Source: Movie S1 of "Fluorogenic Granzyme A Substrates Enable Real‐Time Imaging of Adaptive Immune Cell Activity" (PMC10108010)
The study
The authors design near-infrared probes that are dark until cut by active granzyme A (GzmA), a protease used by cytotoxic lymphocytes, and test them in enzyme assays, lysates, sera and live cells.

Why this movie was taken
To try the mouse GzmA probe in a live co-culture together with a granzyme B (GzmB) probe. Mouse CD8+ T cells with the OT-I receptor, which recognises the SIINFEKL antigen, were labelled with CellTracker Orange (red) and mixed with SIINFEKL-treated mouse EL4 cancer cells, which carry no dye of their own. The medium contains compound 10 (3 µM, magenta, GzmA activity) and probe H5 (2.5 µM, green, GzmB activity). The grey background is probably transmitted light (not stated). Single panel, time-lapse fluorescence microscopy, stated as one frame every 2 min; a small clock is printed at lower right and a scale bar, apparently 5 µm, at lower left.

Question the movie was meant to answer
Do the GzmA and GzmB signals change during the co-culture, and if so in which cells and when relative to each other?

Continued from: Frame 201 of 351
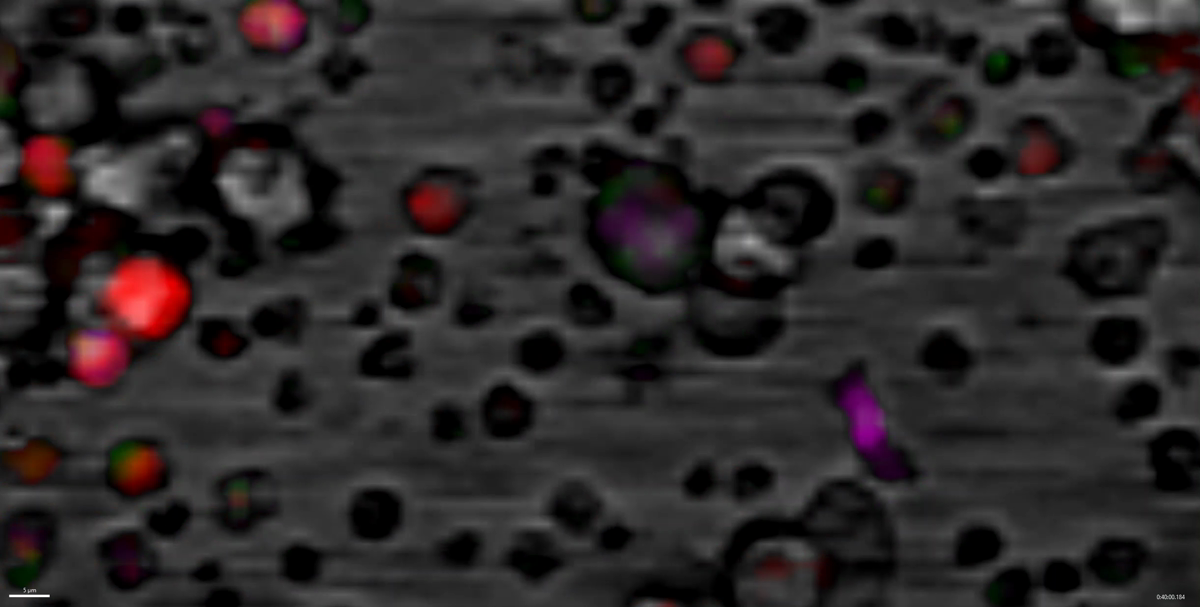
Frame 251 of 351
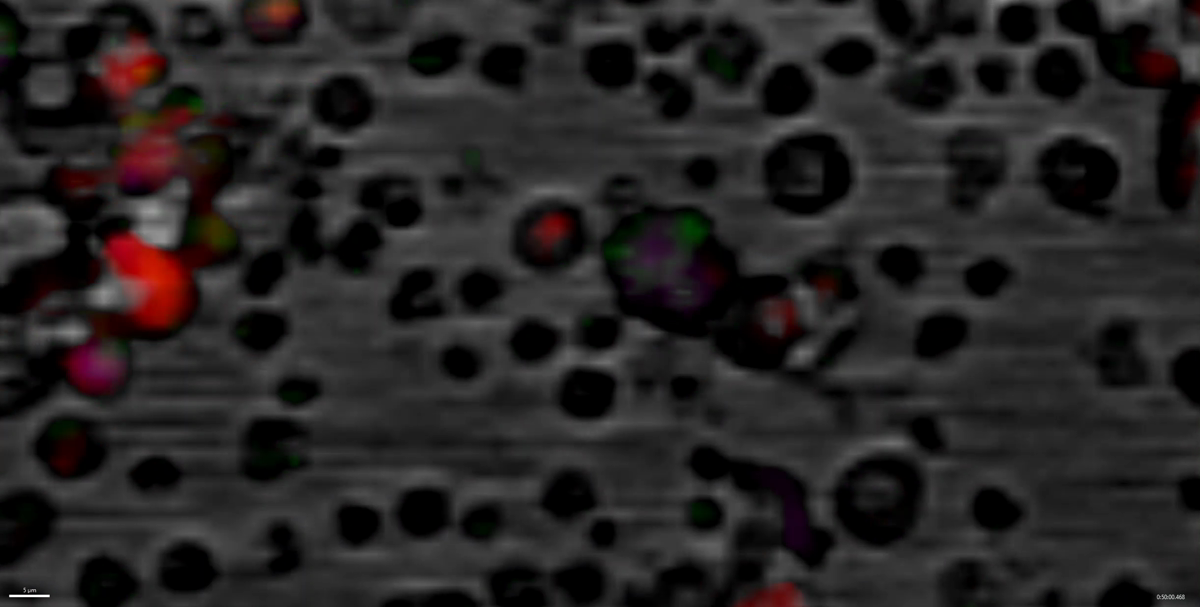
OT-I T cells converge on the left clump over these ten minutes of the movie clock. From about four minutes in, several CellTracker-positive cells press between its unlabelled, probable EL4 cells, some with GzmB-probe patches. Chemokine or antigen cues may recruit them, though settling is possible. The brightest T cell stays round at first, then elongates and curves around an unlabelled cell, a firmer sign of engagement than closeness. Its GzmA-probe-positive neighbour remains below. A pale unlabelled cell beside them briefly carries a CellTracker film, turns ghost-like and disappears; killing is possible, but so is defocus, and neither probe clearly lights it.

In the dark body, GzmB-probe signal climbs over several time points to a broad maximum at eight minutes, then falls by more than half in one step, while GzmA-probe signal persists. A T cell elongates, apparently crawls toward the body and rounds up alongside only at the end, too late to have caused that rise. But an unlabelled neighbour carrying a patch of CellTracker stays at or near the body's other side throughout, so T-cell material was close; whether it delivered anything cannot be seen. The fast fall again suggests turning or a focus change.

The rod thins and nearly loses its GzmA-probe signal.

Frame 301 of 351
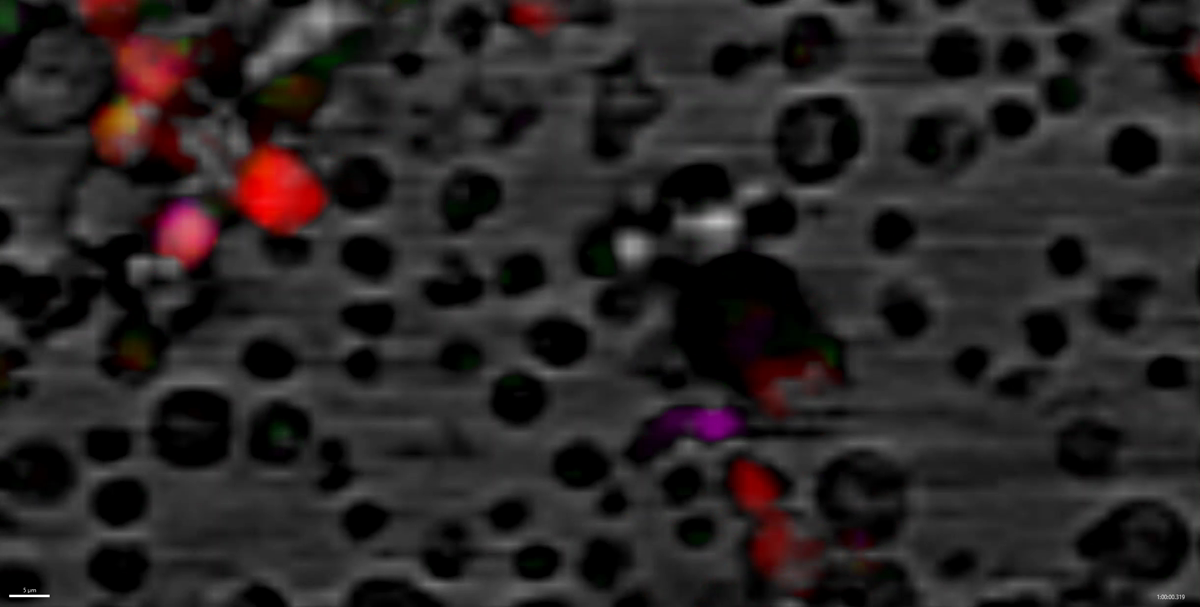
One OT-I T cell now gives the clearest sustained GzmA-probe signal, while the unlabelled cells around it still do not. Over ten minutes by the movie clock, the GzmA-positive cell in the left clump keeps that signal throughout: it first looks dim, then from six minutes stays brighter for three time points, with some GzmB-probe signal at its edge. Its CellTracker rises more than its GzmA-probe signal, so focus probably drives much of the brightening, but its CellTracker-bright neighbour lacks comparable GzmA-probe signal, arguing against simple spillover. That neighbour releases its curved hold, stretches and rounds up again: flexible, short-lived engagement.

The dark body keeps both signals until eight minutes, then loses nearly all of both in one step. A small CellTracker-positive body with some GzmB-probe signal comes close by four minutes and reaches it by six, and CellTracker later lies along its lower edge. Contact thus precedes loss, not gain; leakage from a damaged cell is possible, but displacement or defocus is simpler.

The rod brightens again as the body darkens, so its earlier dimming was no lasting loss and a change of plane there is likely.

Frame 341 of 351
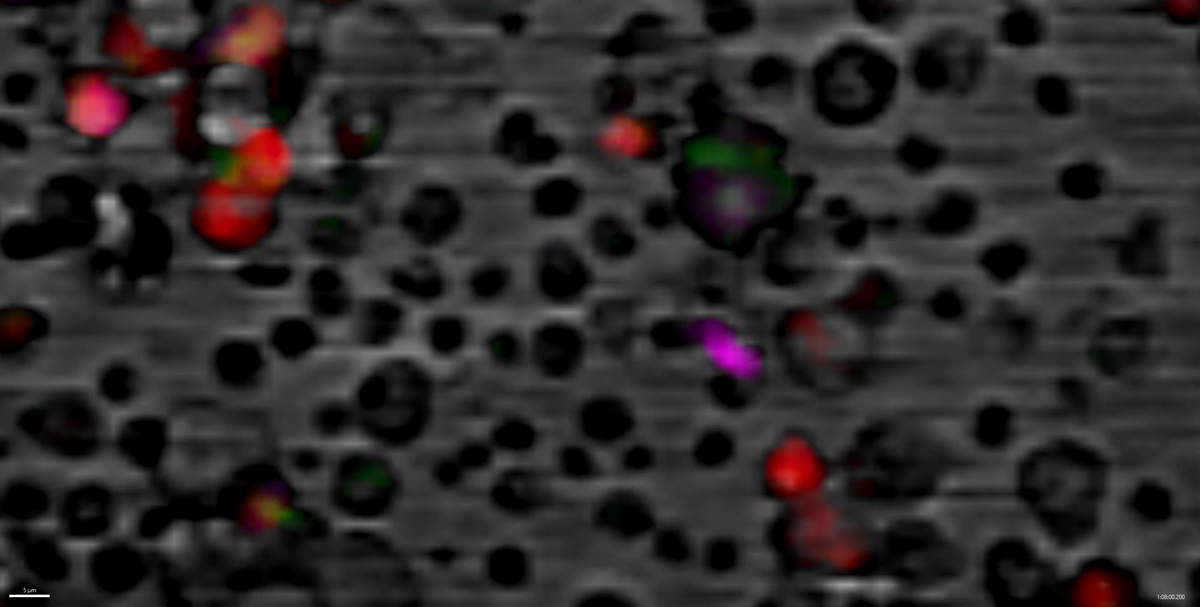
The dark, probable EL4 body regains both granzyme signals within one time point, then keeps them for the rest of these eight minutes by the movie clock. Such full recovery makes last note's leakage idea unlikely and favours displacement or defocus. The places where GzmA or GzmB stands out alone shift at each step, as in a turning cell or overlapping cells, while GzmA-probe signal stays spread through the interior, so neither protease leads. A CellTracker-positive T cell appears nearby just as the signals return, touches or nearly touches the body for two time points, the second with GzmA-probe signal of its own, then stands slightly apart. Brightening precedes that contact, so it does not show delivery. The CellTracker along the body's lower edge separates with a round, dim cell, so it probably belonged to that neighbour.

In the left clump, a second T cell now carries GzmA-probe signal, while the first stays bright, then disappears from its place; a similar cell farther up may be it. The CellTracker-bright T cell ends as two stacked bodies, probably two cells, with a GzmB-probe patch alongside. Their unlabelled partners remain largely dark in both probes.

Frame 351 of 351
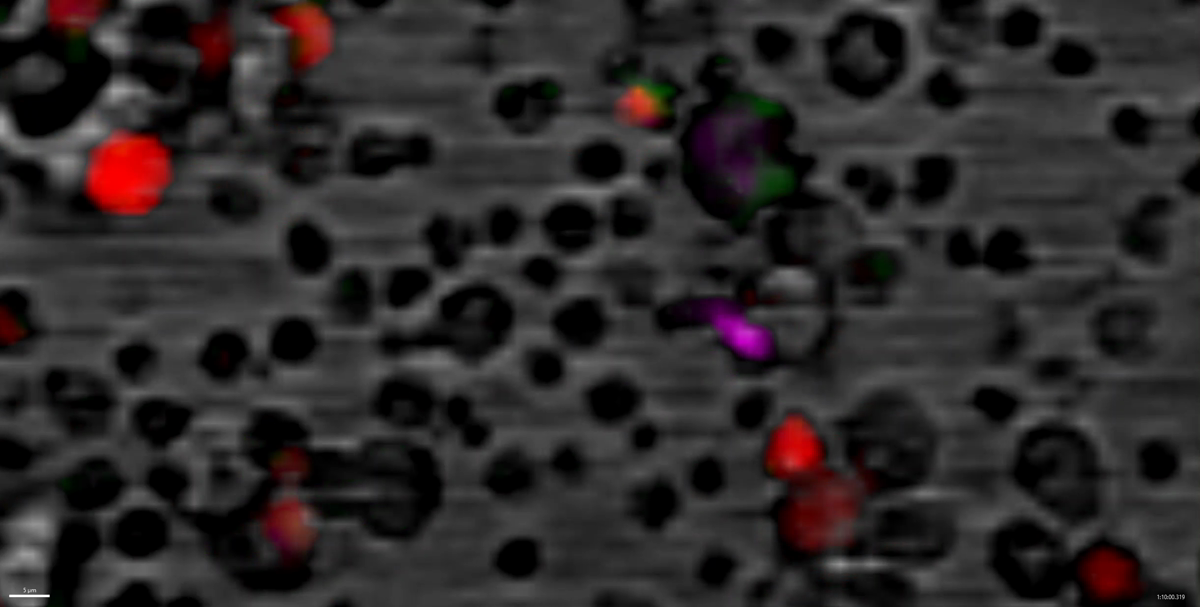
OT-I T cells are still exchanging contacts as the movie ends, and lasting granzyme activity is seen in only one unlabelled body. In this last two-minute step, the stacked T cells and the second GzmA-probe-positive T cell leave their places in the left clump. One large, round T cell now sits at its edge, CellTracker-bright but almost free of probe signal. It may be one of the stacked cells, and its darkness again argues against simple spillover. Its full CellTracker brightness also shows that the dye has not simply bleached away across the field.

The dark, probable EL4 body keeps both signals, but its GzmB-probe zone moves to one side and its rim while GzmA-probe signal spreads inside, again fitting rotation or overlap. The nearby T cell gains a GzmB-probe edge yet stands apart, so activity there is probably its own.

The streaked unlabelled cell near the rod loses most of its CellTracker, favouring an overlying T cell over uptake.

Over 70 minutes by the movie clock, both signals change in T cells and in the dark body, which holds them from about 30 minutes with one dark time point at 60. I can defend neither an order nor delivery by a particular T cell.

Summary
OT-I CD8+ T cells recognise SIINFEKL on EL4 cells. From other work, recognition makes them polarise granules to the contact and deliver perforin and granzymes; each probe lights up when its granzyme cuts it. At 0 min, a few CellTracker-positive T cells sat among nearly dark unlabelled cells; faint GzmB-probe signal marked only the dark, probable EL4 body and the edge of one T cell. From about 16 to 28 min, many more CellTracker-positive bodies came into view, several with GzmA- or GzmB-probe signal, and T cells wedged into the left clump. In the dark body, weak GzmA-probe signal built up from about 12 to 24 min; after a dim spell, both signals jumped at 30 min. They then lasted to 70 min, with one dark time point at 60. T cells kept exchanging partners, and by 50 min one curved around an unlabelled cell while its neighbour carried GzmA-probe signal. By then most small bodies had turned dark-centred and lost CellTracker. The brightest T cells kept theirs, so a moving focal plane explains this rise and fall better than bleaching.

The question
The movie answers partly. Both signals change. Beyond faint GzmB-probe edges at the start, they appear in CellTracker-positive cells from about 16 to 20 min (frames 81-101), peak near 24-30 min and become rarer by 40-50 min (frames 201-251), largely as focus shifts. The dark, probable EL4 body behaves differently: both signals outlast the field-wide fall (frames 151-351, except 301), as expected of a target with lasting granzyme activity. In an earlier OT-I/EL4 co-culture the GzmB probe likewise rose inside targets as synapses formed [PMC9061857]. On order, its GzmB-probe signal was visible first (frame 1) but flickered; GzmA-probe signal was the first to build up steadily (frames 61-121), and both jumped together at frame 151. I therefore cannot defend an order. T cells or CellTracker-bearing neighbours touched the body several times, but no rise clearly followed a contact, so delivery is not shown. Focus changes, overlap of the two signals in the composite image and the body's uncertain identity limit these conclusions.

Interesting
First, T cells differ in granzyme activity: one in the left clump stays GzmA-probe-positive from 50 to 60 min (frames 251-301) beside a CellTracker-brighter neighbour without comparable signal. This could reflect activation state or granule content. I am fairly confident the difference is real, since the brightest CellTracker cells have little GzmA-probe signal; sorting T cells by probe signal, then staining granzymes and activation markers, with GzmA-knockout T cells as a control, would test it.

Second, in the dark body GzmA-probe signal is the steadier and usually fills the interior, while GzmB-probe signal is patchier, often at the rim, and changes place from one time point to the next (frames 161, 191, 351). The cleaved probes could sit in different compartments, but overlapping cells are equally plausible. My confidence is low. Confocal stacks with membrane, lysosome and death dyes would decide.

Third, a flexible rod without CellTracker or GzmB-probe signal brightens to a peak near 26 min, almost fades at 50-58 min and recovers by 60-70 min. Its peak coincides with that of the small bodies, so focus probably drives much of the change. It could be a cell fragment holding active protease, or debris binding probe. I am unsure; a GzmA inhibitor, an uncleavable probe and a cell-free control would separate these.

